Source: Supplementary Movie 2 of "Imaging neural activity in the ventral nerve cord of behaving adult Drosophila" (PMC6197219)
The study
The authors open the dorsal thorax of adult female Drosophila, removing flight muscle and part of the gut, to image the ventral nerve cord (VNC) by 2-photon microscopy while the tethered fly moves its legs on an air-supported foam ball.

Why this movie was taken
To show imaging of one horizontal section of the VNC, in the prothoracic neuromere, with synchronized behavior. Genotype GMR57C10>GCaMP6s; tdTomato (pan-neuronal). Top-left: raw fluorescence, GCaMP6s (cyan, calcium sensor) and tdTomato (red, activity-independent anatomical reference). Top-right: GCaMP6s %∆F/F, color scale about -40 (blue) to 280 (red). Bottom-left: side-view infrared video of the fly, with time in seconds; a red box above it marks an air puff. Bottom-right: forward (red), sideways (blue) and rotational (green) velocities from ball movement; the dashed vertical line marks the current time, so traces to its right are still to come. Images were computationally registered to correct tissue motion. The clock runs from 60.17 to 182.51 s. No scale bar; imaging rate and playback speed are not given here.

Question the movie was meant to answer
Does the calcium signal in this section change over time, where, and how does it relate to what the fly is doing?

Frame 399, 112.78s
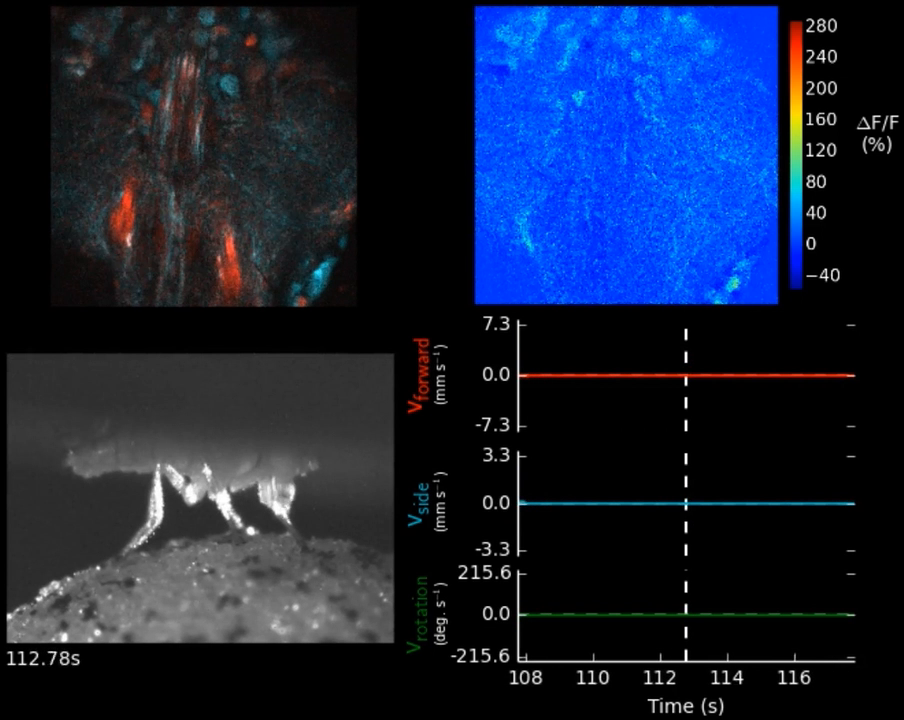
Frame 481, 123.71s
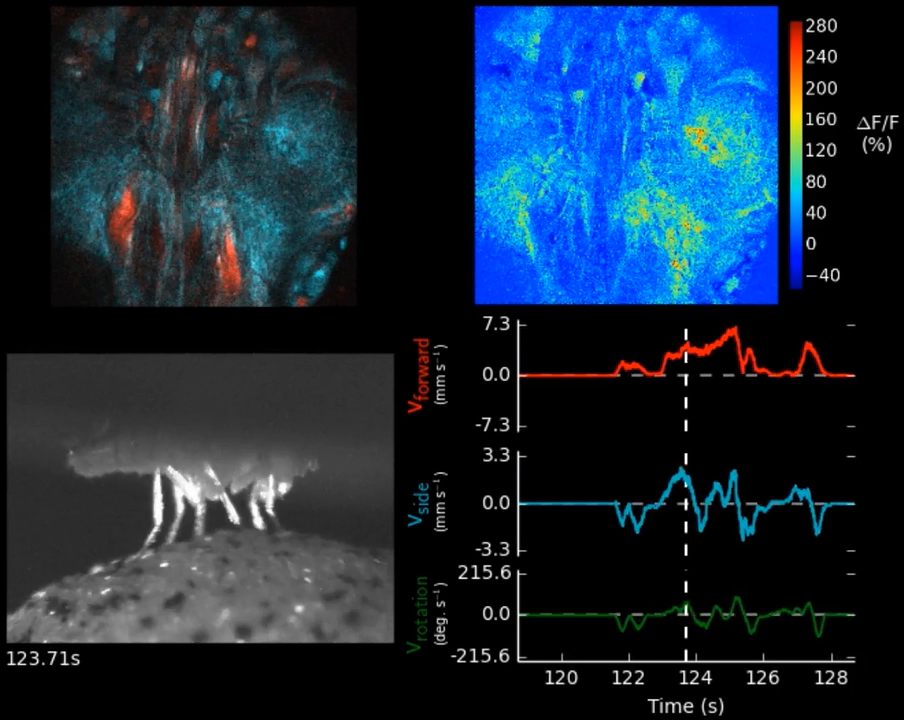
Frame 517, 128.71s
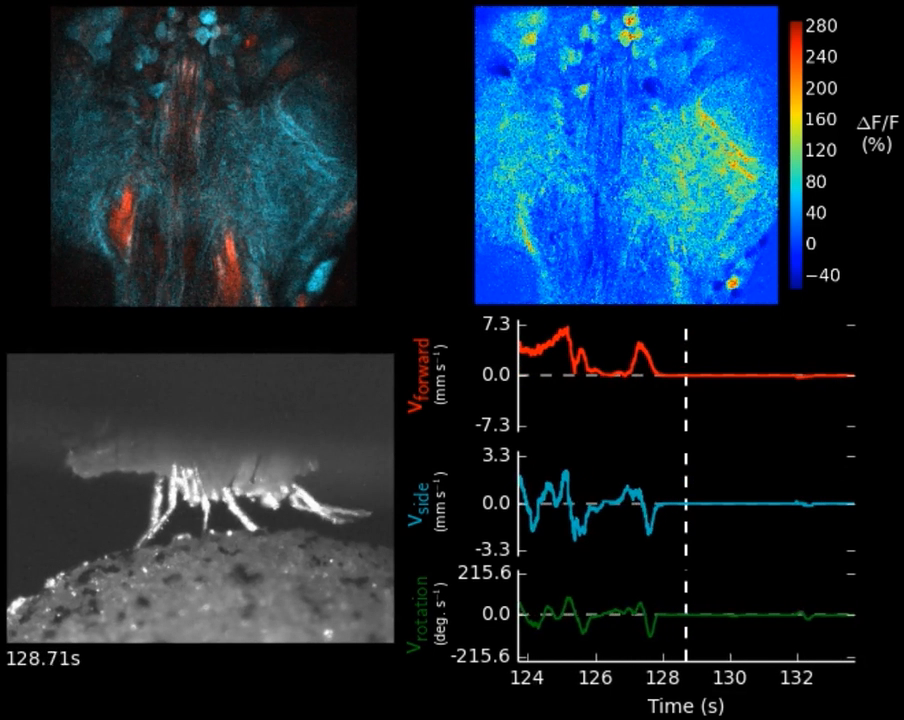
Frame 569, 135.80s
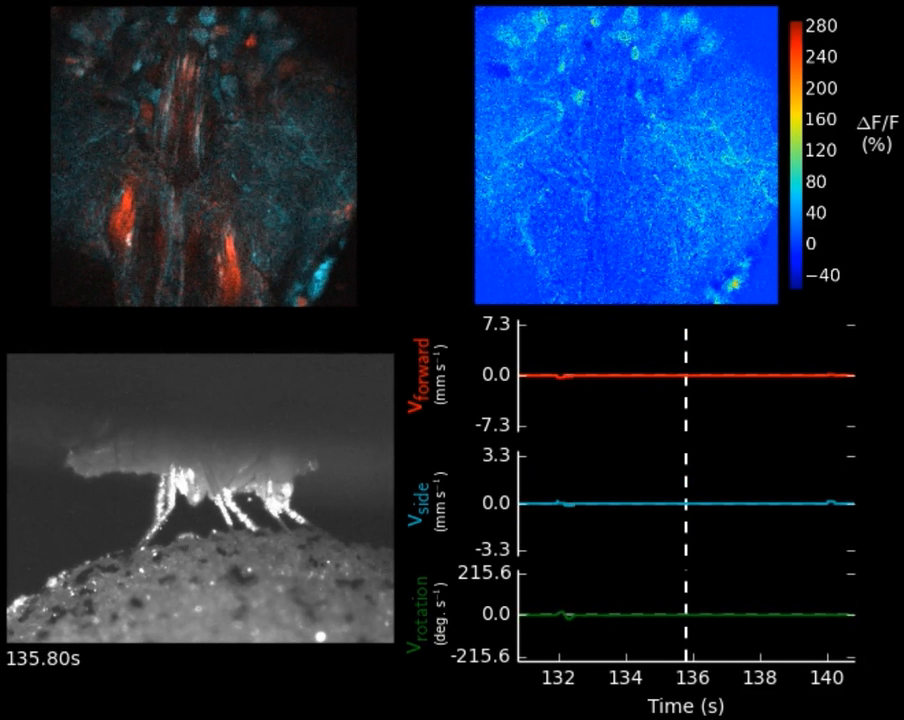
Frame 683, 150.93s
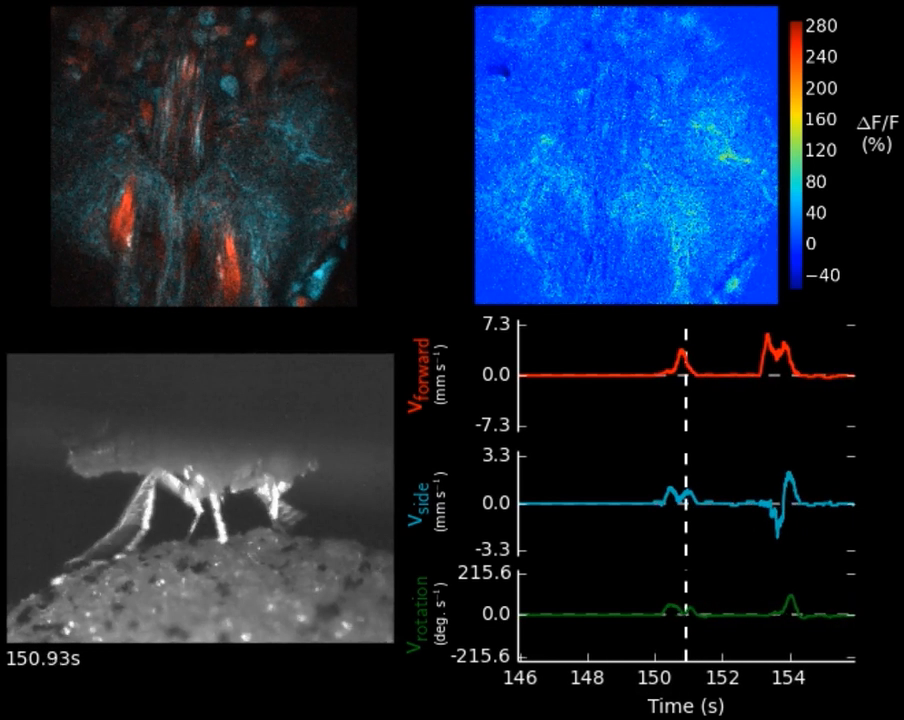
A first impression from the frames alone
Front-leg rubbing and stepping recruit different parts of the same neuropil. Seen: when the front legs rub in the air and the ball is nearly still, the strip dims while the lateral neuropil stays high (parts about 140-220% ΔF/F). During walking the strip brightens to rival or exceed the lateral neurites. The pattern recurs in four rubbing bouts. The plateau at 128.7-132.9 s is too long to be residual calcium, given the roughly 2 s half-time seen after other bouts. Inference: grooming may keep local front-leg motor drive and feedback active, while neurons linking leg segments, or afferents signalling load, are engaged mainly when legs step on the ball. The air-supported legs also remove ground contact, so load feedback is an alternative to a separate walking population. Rubbing also displaces the cord.

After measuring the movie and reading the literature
Leg rubbing and walking light different cord areas
In this one fly's front-leg nerve centre, a rear strip glows mainly during walking while the side areas stay bright during front-leg rubbing, which the paper itself already maps and plots in its Figure 2.

Two tests that would carry this further cannot be run: no second animal has matching images with behaviour, and nothing in the movies separates cell types or ground load. What follows holds for one fly and one plane.

During walking, a posterior strip of the prothoracic neuropil brightens on both sides. When the fly stands and rubs its front legs, the strip fades while lateral neuropil stays bright. On the right, the strip fell in 4 of 4 rubbing bouts. The strip-to-inner-edge GCaMP/tdTomato ratio was below 1 in 4 of 4 rubbing bouts (0.63-0.74) and above 1 in 8 of 9 walking bouts (1.05-1.27). The exception, 0.82, is a walk immediately after rubbing. The left side goes the same way, but its ranges touch at that walk (0.72 against 0.73).

The observation needs narrowing. The brightest lateral core is active in both behaviours; the rubbing preference lies in its inner and posterolateral surround. The strip matches the lateral region in the walking frames named by the reader, but over nine walking bouts it equals it in three and is lower in six. Absolute levels also overlap: the strip averages 62% in one rubbing bout and in one walking window. It keeps some activity in rubbing, and its fading is slower than resting decay, so nothing shows it is suppressed.

Artefact is unlikely. tdTomato falls during rubbing in both territories by similar amounts, and the ratio preserves the contrast. Residual calcium fails: the inner edge rises in 3 of 4 rubbing bouts, and adding rubbing to a walking model raises its R2 from 0.46 to 0.91 with decay refitted. At a fixed decay, the gain beats every circular shift of the bouts.

The result is already in the source paper. Figure 2b-d maps grooming and walking weights in this recording and plots a grooming ROI against a walking ROI with these same four bouts shaded; Methods tie Movie 2 to that figure. Figure 1 and Supplementary Figure 4, also opened, show anatomy and registration only. My additions are controls.

Seen: two territories with different behavioural weighting. Untested: local motor drive, sensory return, intersegmental neurons or load as cause. Movie 5 fly 1 repeats the map but is very probably the same fly; flies 2 and 3 do not show it and have no behaviour video. Recordings of single ascending neurons are compatible with separate populations, without establishing them here.

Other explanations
1. Residual calcium from the preceding walk: about 3%. Against: the inner edge rises in 3 of 4 rubbing bouts and decays at rest with about 1.9-2.8 s half-time. A walk-only fit chooses an implausible 5 s decay there and reaches R2 0.46, against 0.91 with rubbing. For: bout four starts already high.
2. Movement or focus artefact as main cause: about 5%. For: tdTomato falls in both areas during rubbing. Against: similar fall, ratio keeps the effect. One plane, so a depth shift is not fully excluded.
3. Strip follows ground load or middle/hind-leg stepping, not a separate walking population: about 40% as a contributor, untested. Front legs are off the ball and other legs nearly still in rubbing, so these are confounded.
4. Active suppression of the strip by rubbing: about 5%. Its fading is not faster than at rest.

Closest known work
Nearest: PMC6197219 (opened), the source. Same fly, bouts and dissociation. Left as new: only controls (joint fit with shift test, tdTomato ratio, decay comparison, bout counts).
PMC10076225 (opened at passages): single ascending neurons encode walking, foreleg actions or eye grooming; T1-only neurons tied to foreleg behaviour. Differs: sparse axons, no neuropil map.
PMC12844901 (opened at passages): 13A/13B inhibitory neurons control leg rubbing; proposes spatial movement modules. Differs: connectome and manipulation; no neuropil calcium map found in the passages read.
PMC9411199 (opened at passages): pan-neuronal prothoracic imaging correlated with ball rotations; no grooming map in the passages read.
PMC6395010 (abstract opening only): whole-brain activity rises in walking, not grooming. Differs: brain.

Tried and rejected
Residual walking calcium, tdTomato-matched dimming and active suppression of the strip were tested and rejected as main causes. Replication in Movie 5 flies 2 and 3: no matching component and no behaviour to align; the same analysis recovers the pattern in fly 1, so it can detect it. The coronal movie could not be mapped to this plane.

